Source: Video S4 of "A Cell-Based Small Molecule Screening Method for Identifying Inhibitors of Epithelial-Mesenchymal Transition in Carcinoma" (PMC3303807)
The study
The authors set up an imaging screen for compounds that affect epithelial-mesenchymal transition (EMT) in NBT-II bladder carcinoma cells exposed to EGF, HGF or IGF-1, and follow up selected compounds by time-lapse video.

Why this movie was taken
It is a follow-up test of one compound, A83-01, an inhibitor of ALK5. Cells were plated sparsely and grown for 72 h into epithelial colonies. Test compound was added overnight, then growth factor just before filming. Six panels, one colony each: top row ("Control"), growth factor only, A EGF, B HGF, C IGF-1; bottom row, A83-01 plus D EGF, E HGF, F IGF-1. Images are greyscale transmitted light, with no fluorescent marker displayed; the paper does not name the contrast method. Images every 5 min for about 19 h; each panel has its own clock, starting at 00:00:00. Compound and growth factor doses for this movie and the scale are not stated; no scale bar is visible.

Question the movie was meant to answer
How do colonies given each growth factor behave over time, and does A83-01 change that behaviour?

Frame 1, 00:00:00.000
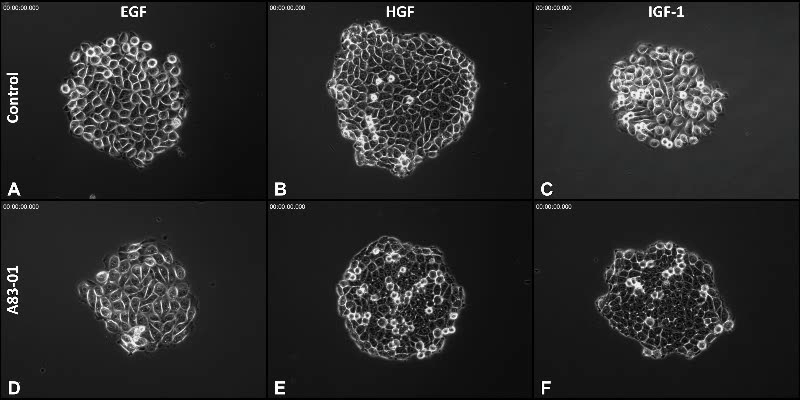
Each panel holds one island of NBT-II bladder carcinoma cells, an epithelial sheet normally held together by E-cadherin junctions and desmosomes. In other work, EGF, HGF and IGF-1 act through their own receptor tyrosine kinases (EGFR, Met, IGF-1R), whose Ras/MAPK, PI3K and Src signalling can loosen those contacts and drive crawling, so a colony spreads and may scatter. ALK5 is the type I TGF-β receptor, which signals through Smad2/3. No TGF-β is listed as added, so if A83-01 restrains the response, that would suggest endogenous TGF-β-family signalling supports it, or that the drug acts off target.

At the start, growth factor has only just arrived and all six colonies are still cohesive, with no scattered cells around them. In the HGF control, flattened polygonal cells meet along continuous borders, and most marginal cells remain attached to their neighbours. Rounded, refractile cells, especially numerous with A83-01 plus HGF, are probably dividing, dying or loosely attached; one frame cannot say which. The colonies already differ: the HGF control is largest, while both EGF colonies and the IGF-1 control have plumper or more elongated, less tightly tiled cells. With one colony per condition, later behaviour must be judged against each colony's own start.

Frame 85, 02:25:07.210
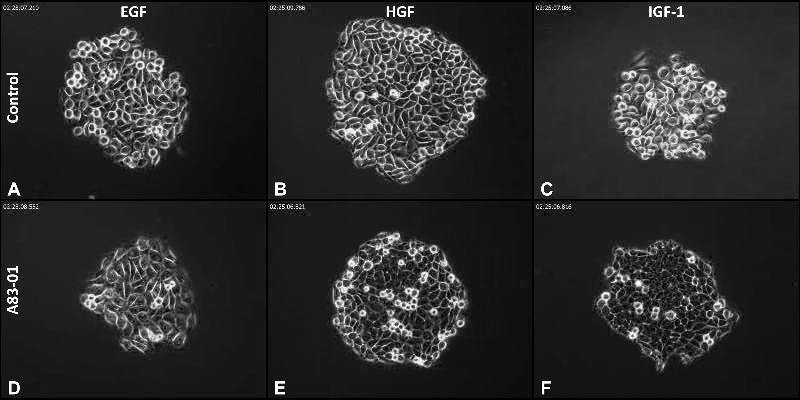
The colonies are loosening and reshuffling internally before any clear scattering. In the IGF-1 control, cells repeatedly change shape and neighbours: a notch opens and then closes along the margin, spindle-shaped cells appear inside, and by now a few thin, flattened cells reach out from one edge. The HGF control widens by about 12%, and its once tightly tiled centre becomes more distinctly outlined and elongated, probably as borders remodel. The EGF control gains rounded, refractile cells but hardly expands.

This early motility probably reflects Src, Rac and MAPK acting on actin, adhesions and junction turnover. Transcriptional EMT may be starting, but these images cannot show it.

A83-01 does not freeze movement or stop division. With EGF, one interior cell rounds by 00:55, becomes a doublet by 01:20 and fades back into the sheet, and others follow by about 02:05, which strongly suggests mitosis. With HGF, the colony widens by about 15%, as much as its control, while cells in its lower half enlarge. With IGF-1, the interior stays compact but the outline still grows by about 7%. No inhibition is visible yet.

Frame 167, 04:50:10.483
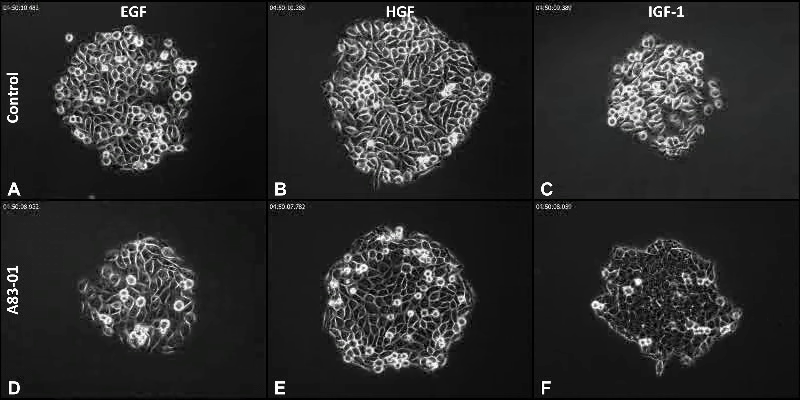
Contacts are now failing locally in the EGF and IGF-1 controls, though neither colony has truly scattered. With EGF, a gap opens inside the sheet near one edge and a few rounded cells stand apart from the margin, while the colony reaches about 1.2 times its starting area. With IGF-1, two cells separate from the edge and seem to be regained within about half an hour. Later, clefts open and shift and cells gather into refractile clumps, with little net expansion. Such reversibility suggests junctions being broken and remade while cells pull on one another, rather than a completed EMT.

HGF control cells elongate further but remain a sheet about 1.2 times its starting area. With A83-01 plus HGF, the compact interior relaxes into larger, elongated cells and the colony reaches 1.4 times its starting area, so ALK5 inhibition does not block early Met-driven spreading; unpacking of a dense starting colony may add to it. A83-01 plus EGF stays mobile and cohesive, with transient rounding, some of it ending in doublets, and about 10% expansion. A83-01 plus IGF-1 keeps its tightly packed core and outline shape, yet grows by about 13%, no less than its IGF-1 control, so restraint of spreading is not evident here.

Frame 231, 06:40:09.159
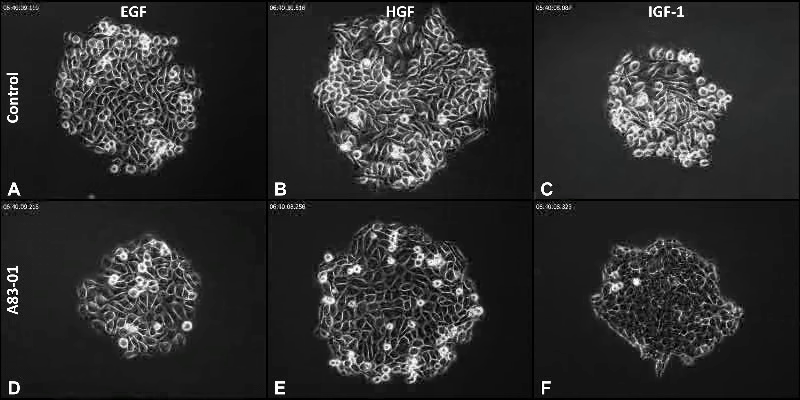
The colonies are still breaking and remaking contacts, and HGF control cells now show the clearest loosening. They become more spindle-shaped, their margin roughens, and a thin, open region develops near the upper edge as the colony widens. Met-driven traction is probably outpacing junction repair there.

In the EGF control, the gap near the edge fills and the stray cells are no longer separate, leaving a nearly continuous sheet. In the IGF-1 control, the protruding edge cells are regained, then interior cells lengthen and align in curved streams while plumper, refractile cells collect around the rim. A new thin area opens beneath one edge as the rim moves outward, taking the colony to about 1.2 times its starting area. Both support reversible detachment.

A83-01 plus HGF spreads faster than its control, to about 1.7 times its starting area against about 1.3, yet stays more continuous. A83-01 plus EGF still rearranges without dispersing. With A83-01 plus IGF-1, the outline and packed core barely change over this interval while several refractile cells disappear, by flattening, finishing division or detaching; beside the widening IGF-1 control, this is the first sign of restraint.

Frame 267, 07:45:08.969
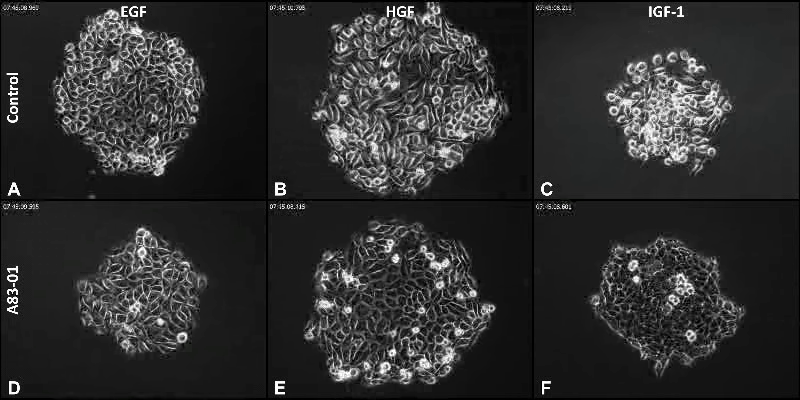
HGF control cells keep trading contacts within a mobile sheet: spindle-shaped cells align in shifting streams, the thin area near the upper edge fills within about 20 minutes, and another opens deeper inside by the end, while the colony keeps widening, by about 10% in this hour. In the IGF-1 control, the curved streams break up as cells gather into a refractile central mass, while a loose arc of rounded cells stands partly apart at one edge. Contractility probably outcompetes spreading there, since the colony does not expand.

The EGF control remains continuous, its margin bulging slightly.

With A83-01 plus EGF, many refractile cells disappear as the sheet looks flatter, probably through respreading, some perhaps after division. A83-01 plus HGF stays cohesive and also widens by about 10%, to nearly 1.9 times its starting area. A83-01 plus IGF-1 holds its outline while cells inside the packed core round up from about 06:50. A lone one becomes a doublet by 07:35 and one in a growing group does so by 07:40, which points to mitosis for these; crowding-driven rounding remains possible for the rest of the group.

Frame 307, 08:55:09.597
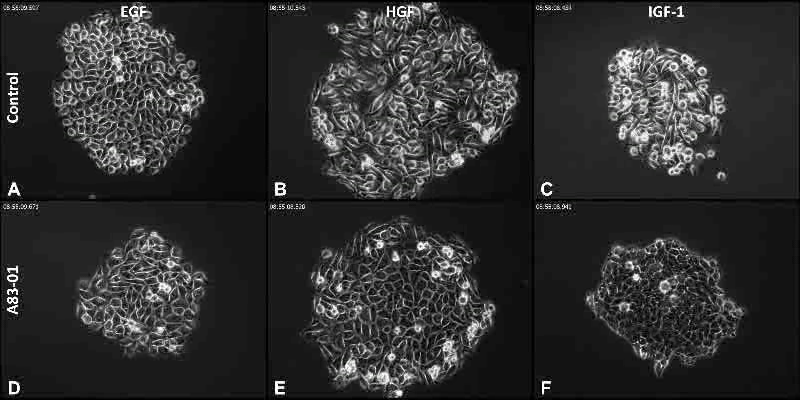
IGF-1 control cells swing from clumping back to streaming. The refractile central mass breaks up within about 25 minutes, interior cells lengthen into curved streams, and plump, rounded cells collect around the rim. The loose arc is drawn back in, but by about 08:45 one cell has separated at the opposite edge, and it moves farther out by the end. It could be an early scatterer or a poorly attached rounded cell; earlier strays were regained.

HGF control cells open and close another interior cleft, their colony widens by about another 10%, and one rounded cell now sits just outside a notch. The EGF control stays cohesive, but its cells become plumper and more sharply outlined, probably as contacts loosen or contractility rises.

With A83-01 plus IGF-1, the lone doublet flattens by about 08:15 and most of the rounded group follows by about 08:30, without the core opening. That sequence of rounding, pairing and flattening fits division better than loosening. One compact bright body nearby has stayed in place since the start without flattening, so it is probably a dead or lodged cell rather than a dividing one. A83-01 plus EGF keeps rearranging. With A83-01 plus HGF, refractile cells gather at one edge around a continuous sheet.

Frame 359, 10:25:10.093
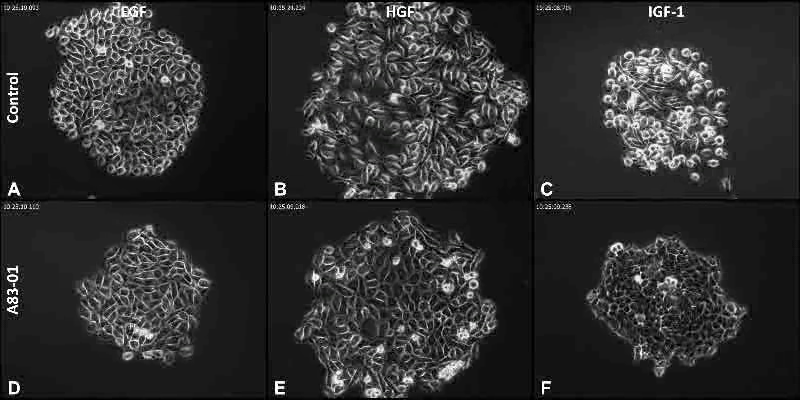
Contact loss is now lasting longer in the HGF control, and one IGF-1 control cell has stayed free of its colony for over an hour. From about 09:40, HGF-treated cells pull apart into thin interior areas that shift and multiply without fully closing, leaving spindle-shaped cells less tightly joined; Met-driven traction is probably outpacing junction repair. In the IGF-1 control, the stray cell keeps moving outward to the limit of view, which fits active crawling, and by the end a thin, elongated cell lies outside the same edge. Its colony still alternates between streaming and a rounded rim.

EGF control cells flatten across an interior patch from about 10:00, but the sheet holds.

With A83-01 plus HGF, the colony reaches about 2.2 times its starting area as a continuous sheet. A smooth, dim oval inside it from about 09:40 is not clearly a gap: it stays brighter than bare substrate, so a very large flattened cell is more likely. A83-01 plus EGF flattens and stays cohesive. A83-01 plus IGF-1 keeps its core and outline; one rounded marginal cell becomes a doublet, probably by division, so the drug-treated colony need not be inactive.

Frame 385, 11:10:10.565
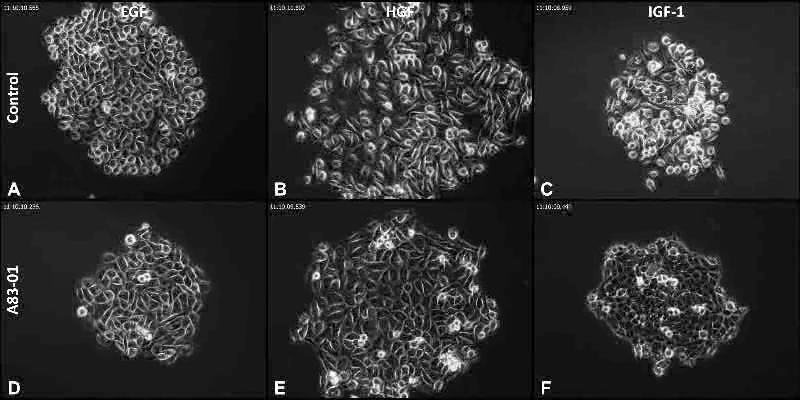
HGF control cells are now losing contact across much of the colony rather than at isolated clefts. Gaps spread between cells on one flank, the spindle shapes give way to shorter, separately outlined cells, and the margin frays, with a few rounded cells standing apart. Contractile pulling on weakened junctions could explain both the shortening and the separation.

IGF-1 control cells break up their streams by about 10:50 and pile into refractile clumps. A rounded cell comes back from the limit of view by about 10:35, probably the earlier stray, and lies beside the thin outlying cell before they approach the colony. Another cell extends from a different part of the rim around 11:05, so detachment remains partly reversible. EGF control cells refill their flattened patch and stay joined.

A83-01 plus HGF is clearly more continuous than its control. Its smooth oval area stays in place while small bordered cells surround it, again favouring a large flat cell over an opening. With A83-01 plus EGF, one rounded interior cell becomes a doublet, probably by division. With A83-01 plus IGF-1, the earlier marginal doublet flattens back in, supporting division, and more refractile cells appear inside an unchanged outline.

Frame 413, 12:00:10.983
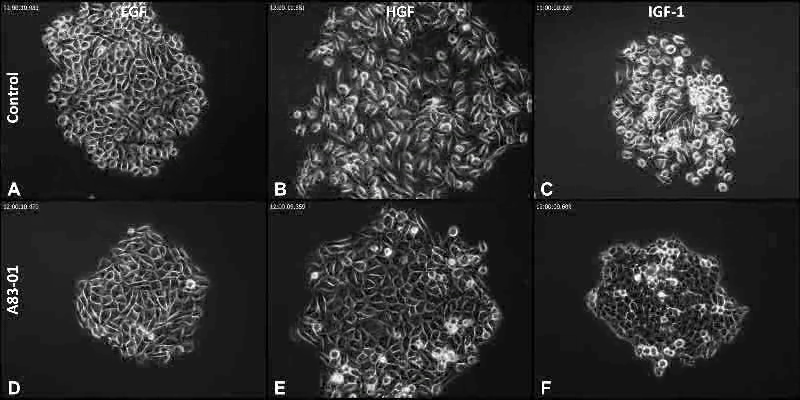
HGF control cells keep losing contact, but the weak zone moves. The gaps on the loosened flank partly refill as cells spread back in by about 11:35, then a larger opening forms inside the upper part of the colony by 11:45 and is still there at 12:00, so the flank gaps read earlier as spreading loss were partly reversible. Neighbour exchange probably shifts traction to new weak junctions.

In the IGF-1 control, both outlying cells are regained by 11:35. The colony then becomes irregular, with a central stream beside a refractile clump and rounded cells loosening along its lower rim. EGF control cells open a narrow cleft near one edge at the end; whether it lasts is unknown.

With A83-01 plus EGF, two rounded marginal cells become doublets around 11:25 and, like the interior doublet, flatten in by 11:45, strongly suggesting division within a cohesive sheet. A83-01 plus HGF stays continuous. With A83-01 plus IGF-1, refractile cells gather at the rim, but the outline holds.

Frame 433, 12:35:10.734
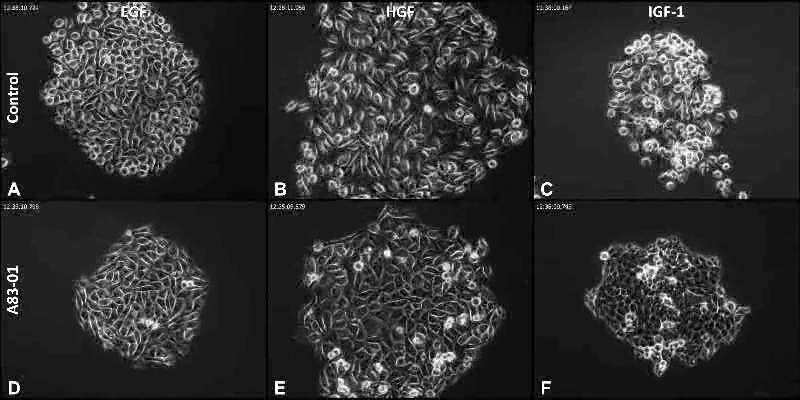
IGF-1 control cells now begin a more convincing dispersal, concentrated at one edge. Rounded cells along the loosened lower rim move outward from about 12:05, and by 12:35 they form a loose trail reaching the limit of view. A spindle-shaped cell leaves the adjacent flank by 12:15, and a rounded cell sits apart there at the end. Meanwhile the central stream breaks up and the main mass rounds into refractile clumps. Contractility probably gathers the well-joined cells while weakly attached marginal cells crawl away; earlier strays were often regained.

In the HGF control, the upper opening shifts toward one flank without closing, and a few cells remain apart at the opposite margin. EGF control cells close their narrow cleft by 12:15, so it was transient; the cell appearing far from this colony enters from outside the view.

With A83-01 plus EGF, another rounded marginal cell becomes a doublet, probably by division. A83-01 plus HGF stays continuous as many cells flatten. A83-01 plus IGF-1 holds its outline, sharpening the contrast with its dispersing control.

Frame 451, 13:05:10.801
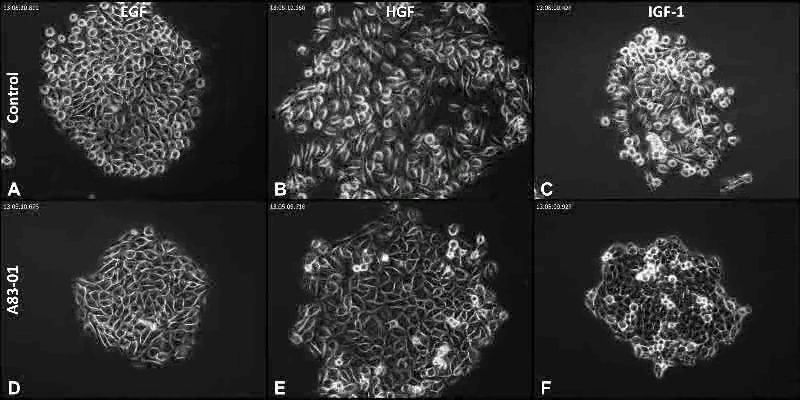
IGF-1 control cells now shed a small group from the colony. The outward trail breaks by about 12:50: its inner cells stay with the colony, while the group at the limit of view loses contact, then flattens and elongates, and is still apart at 13:05. Spreading while apart argues against passive shedding of dying cells and fits crawling on matrix adhesions, but only about 15 minutes of isolation are seen, and earlier strays were often regained. Meanwhile the refractile mass loosens into many separately rounded cells across the lower half, as cell-cell contacts probably weaken there more broadly.

HGF control cells pull back around the flank opening, which grows into a large cavity with a few thin cells inside; elsewhere the margin bulges and catches up with the former strays. EGF control cells remain joined, though several rounded cells loosen at the rim.

With A83-01 plus EGF, the marginal doublet flattens in, again supporting division. A83-01 plus HGF keeps a continuous, flattened interior, but rim cells loosen locally. A83-01 plus IGF-1 gains interior refractile cells without its outline opening.

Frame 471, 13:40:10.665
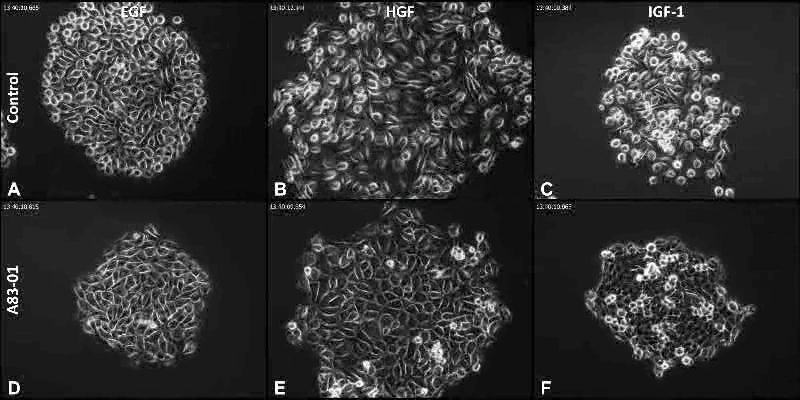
HGF control cells move back into the flank cavity, so that large opening was reversible too. Elongated cells stream in from its borders and largely fill it by about 13:30, but a thinner area opens lower in the colony by 13:40. Cells now lie more evenly spread with many small spaces between them, suggesting that motility redistributes cells while junctions stay weak.

In the IGF-1 control, the separated cells round up again by 13:15, and a trail from the colony nearly reaches them around 13:25 before it breaks, leaving a rounded pair apart. Spreading and isolation are both still unstable. The main mass alternates again, with central streams inside a rounded rim.

EGF control cells elongate and thin in a patch near one flank from about 13:30, without detaching.

A83-01 plus EGF shifts from spindle-shaped toward more polygonal cells within the same outline, fitting maintained contacts. A83-01 plus HGF stays continuous, its flattened cells more broadly spread. A83-01 plus IGF-1 barely changes.

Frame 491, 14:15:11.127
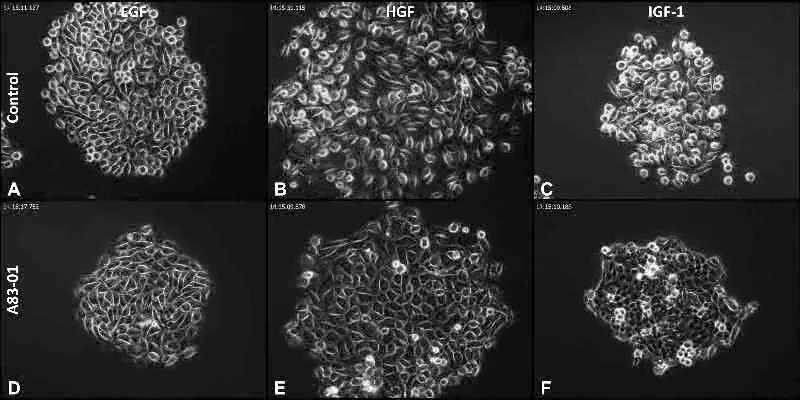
HGF control cells lose contact more evenly, as cells across the lower half separate instead of pulling back around one large cavity. The thin lower area shifts and refills by about 14:05, but the incoming cells become short, separately outlined crescents and rounds with spaces between them, and several stand loose along the adjoining margin. Reduced adhesion with continued contractility would explain this; full dispersal is not reached.

In the IGF-1 control, the outlying pair persists, elongating and then rounding. Another rounded cell joins the outlying group by 14:15, probably from the nearby rim, while interior streams give way to individually rounded cells. EGF control cells refill their thin patch but open a marginal notch from about 14:00 that lasts through 14:15, as neighbouring cells lengthen into streams.

A83-01 plus HGF disperses its refractile rim cluster into single rounded cells; one interior cell becomes a doublet, probably by division, and the sheet stays continuous. A83-01 plus EGF barely changes. A83-01 plus IGF-1 gains a small rounded cluster at its lower rim, fitting division or local loosening, without opening.

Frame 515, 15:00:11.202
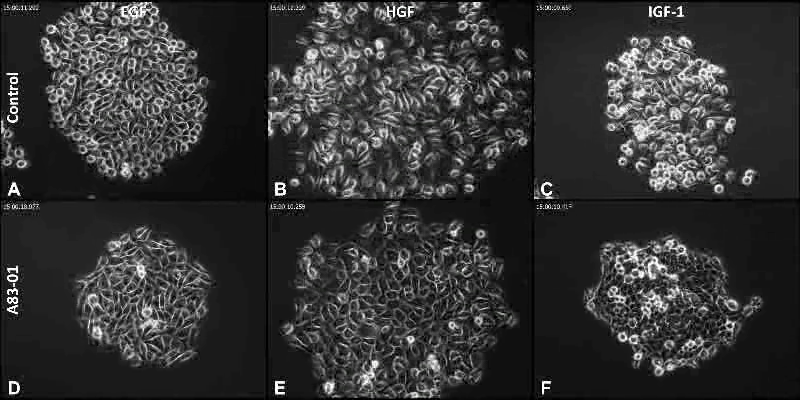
IGF-1 control cells keep leaving and rejoining the lower edge. The outlying group thins to a single visible cell by 14:25, then rounded rim cells move outward and collect below the colony by about 14:45. By 15:00 these have gathered into a broad refractile clump, with three rounded cells still apart, so weak contacts have not become lasting dispersal.

HGF control cells briefly elongate into fuller streams, then shorten and separate again, leaving spaces across the lower half and a frayed upper flank. EGF control cells fill their marginal notch and stay joined.

With A83-01 plus EGF, an interior cell rounds by 14:25 and is a doublet by 15:00, fitting mitosis; others round nearby. With A83-01 plus HGF, the refractile interior doublet flattens into the sheet, supporting division there too. With A83-01 plus IGF-1, the lower cluster disperses while refractile cells multiply across the upper core; rounding or local loosening could explain this, but the outline largely holds.

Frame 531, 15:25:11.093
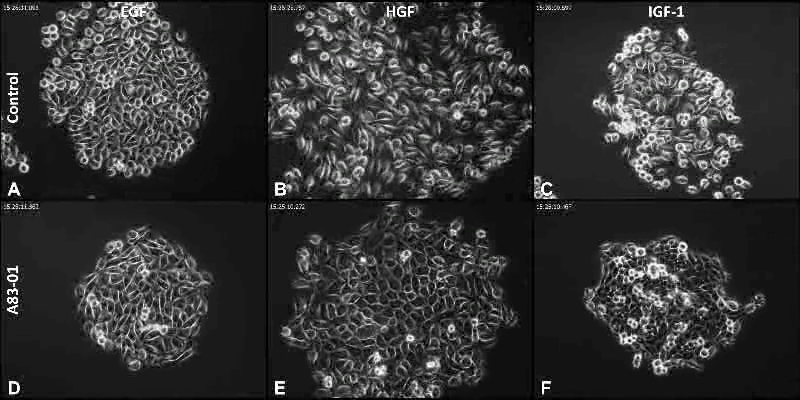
IGF-1 control cells break up the clump below the colony within about 10 minutes, so that gathering was transient. Its cells spread apart as separately rounded and crescent-shaped cells, leaving gaps across the lower half, while a refractile cluster builds on one flank and a few cells bulge from it. The outlying group grows to about five cells near the loosened edge by 15:20 and stays apart at 15:25. Contraction probably shifts to the flank while weakly joined marginal cells crawl outward, though earlier groups like this were regained.

HGF control cells open a thin area in the upper flank by 15:10 that persists, as cells below lengthen into streams, again moving the weak zone rather than scattering. EGF control cells stay joined, but a few rounded cells loosen at the upper margin.

A83-01 plus HGF tiles into flatter, more polygonal cells, fitting maintained contacts. With A83-01 plus EGF, at least three rounded cells, two on one flank and one inside, become doublets between 15:05 and 15:25, probably a run of divisions within the cohesive sheet. With A83-01 plus IGF-1, refractile cells persist in the core without the outline opening, so its rounding has not led to dispersal.

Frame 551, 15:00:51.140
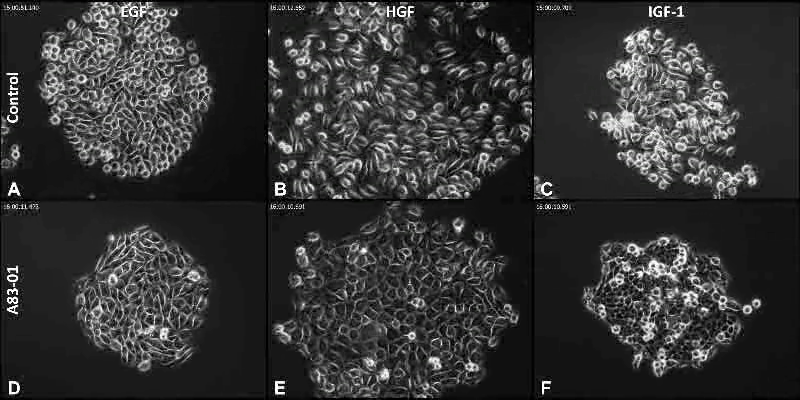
HGF control cells keep the upper-flank weak zone open through 16:00, so this loss of contact is lasting longer than most earlier gaps. Across the rest of the colony, cells line up in parallel ranks of crescents with narrow spaces between them, while rounded cells loosen along the opposite margin. Coordinated crawling probably persists despite weak junctions.

IGF-1 control cells again reverse their dispersal: the outlying group gathers into a clump by 15:50 and reconnects with the lower edge by 16:00 as the gaps above refill. The flank cluster shrinks, with one cell extending outward. EGF control cells become plumper and looser around the upper rim, but the interior stays joined.

With A83-01 plus IGF-1, a marginal protrusion thins, leaving two rounded cells at or just beyond the edge from about 15:50. This local detachment, possibly after division, shows that restraint is incomplete, although the main outline holds. With A83-01 plus HGF, an interior cell rounds and becomes a doublet, probably by division, within a continuous sheet. A83-01 plus EGF stays cohesive as a few cells round.

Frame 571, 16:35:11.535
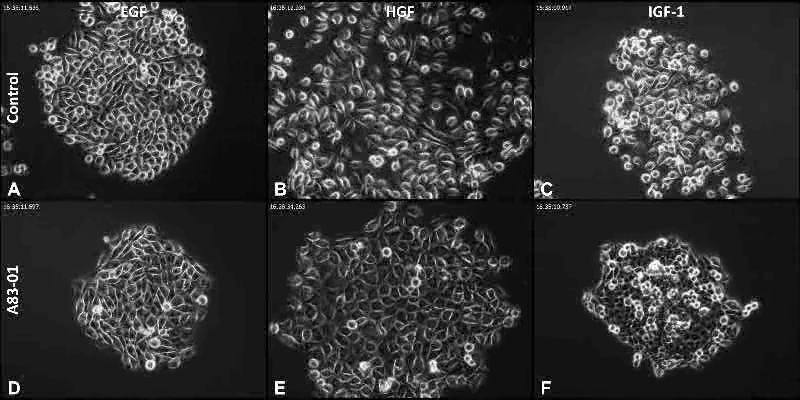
HGF control cells are now coming apart more widely, and the weakness is no longer confined to one zone. Cells enter the upper-flank opening without sealing it: by 16:25-16:35 short, rounded cells, several in pairs, stand apart inside it, while new spaces open across the opposite upper half. Spindle-shaped streams persist below, so motility probably continues as junctions fail to re-form, closer to scattering than the earlier shifting gaps.

IGF-1 control cells draw the flank extension back by about 16:25 and loosen the reconnected lower clump into separately rounded cells. The lower half becomes a loose field with a few marginal cells apart, again without clear escape. EGF control cells remain largely joined, but one, then two rounded cells stand off the upper rim from about 16:25.

A83-01 plus HGF stays continuous; its earlier interior doublet flattens, supporting division, as other cells round. A83-01 plus EGF stays cohesive. With A83-01 plus IGF-1, core cells keep rounding, but the two marginal cells stay beside a short protrusion rather than migrating away.

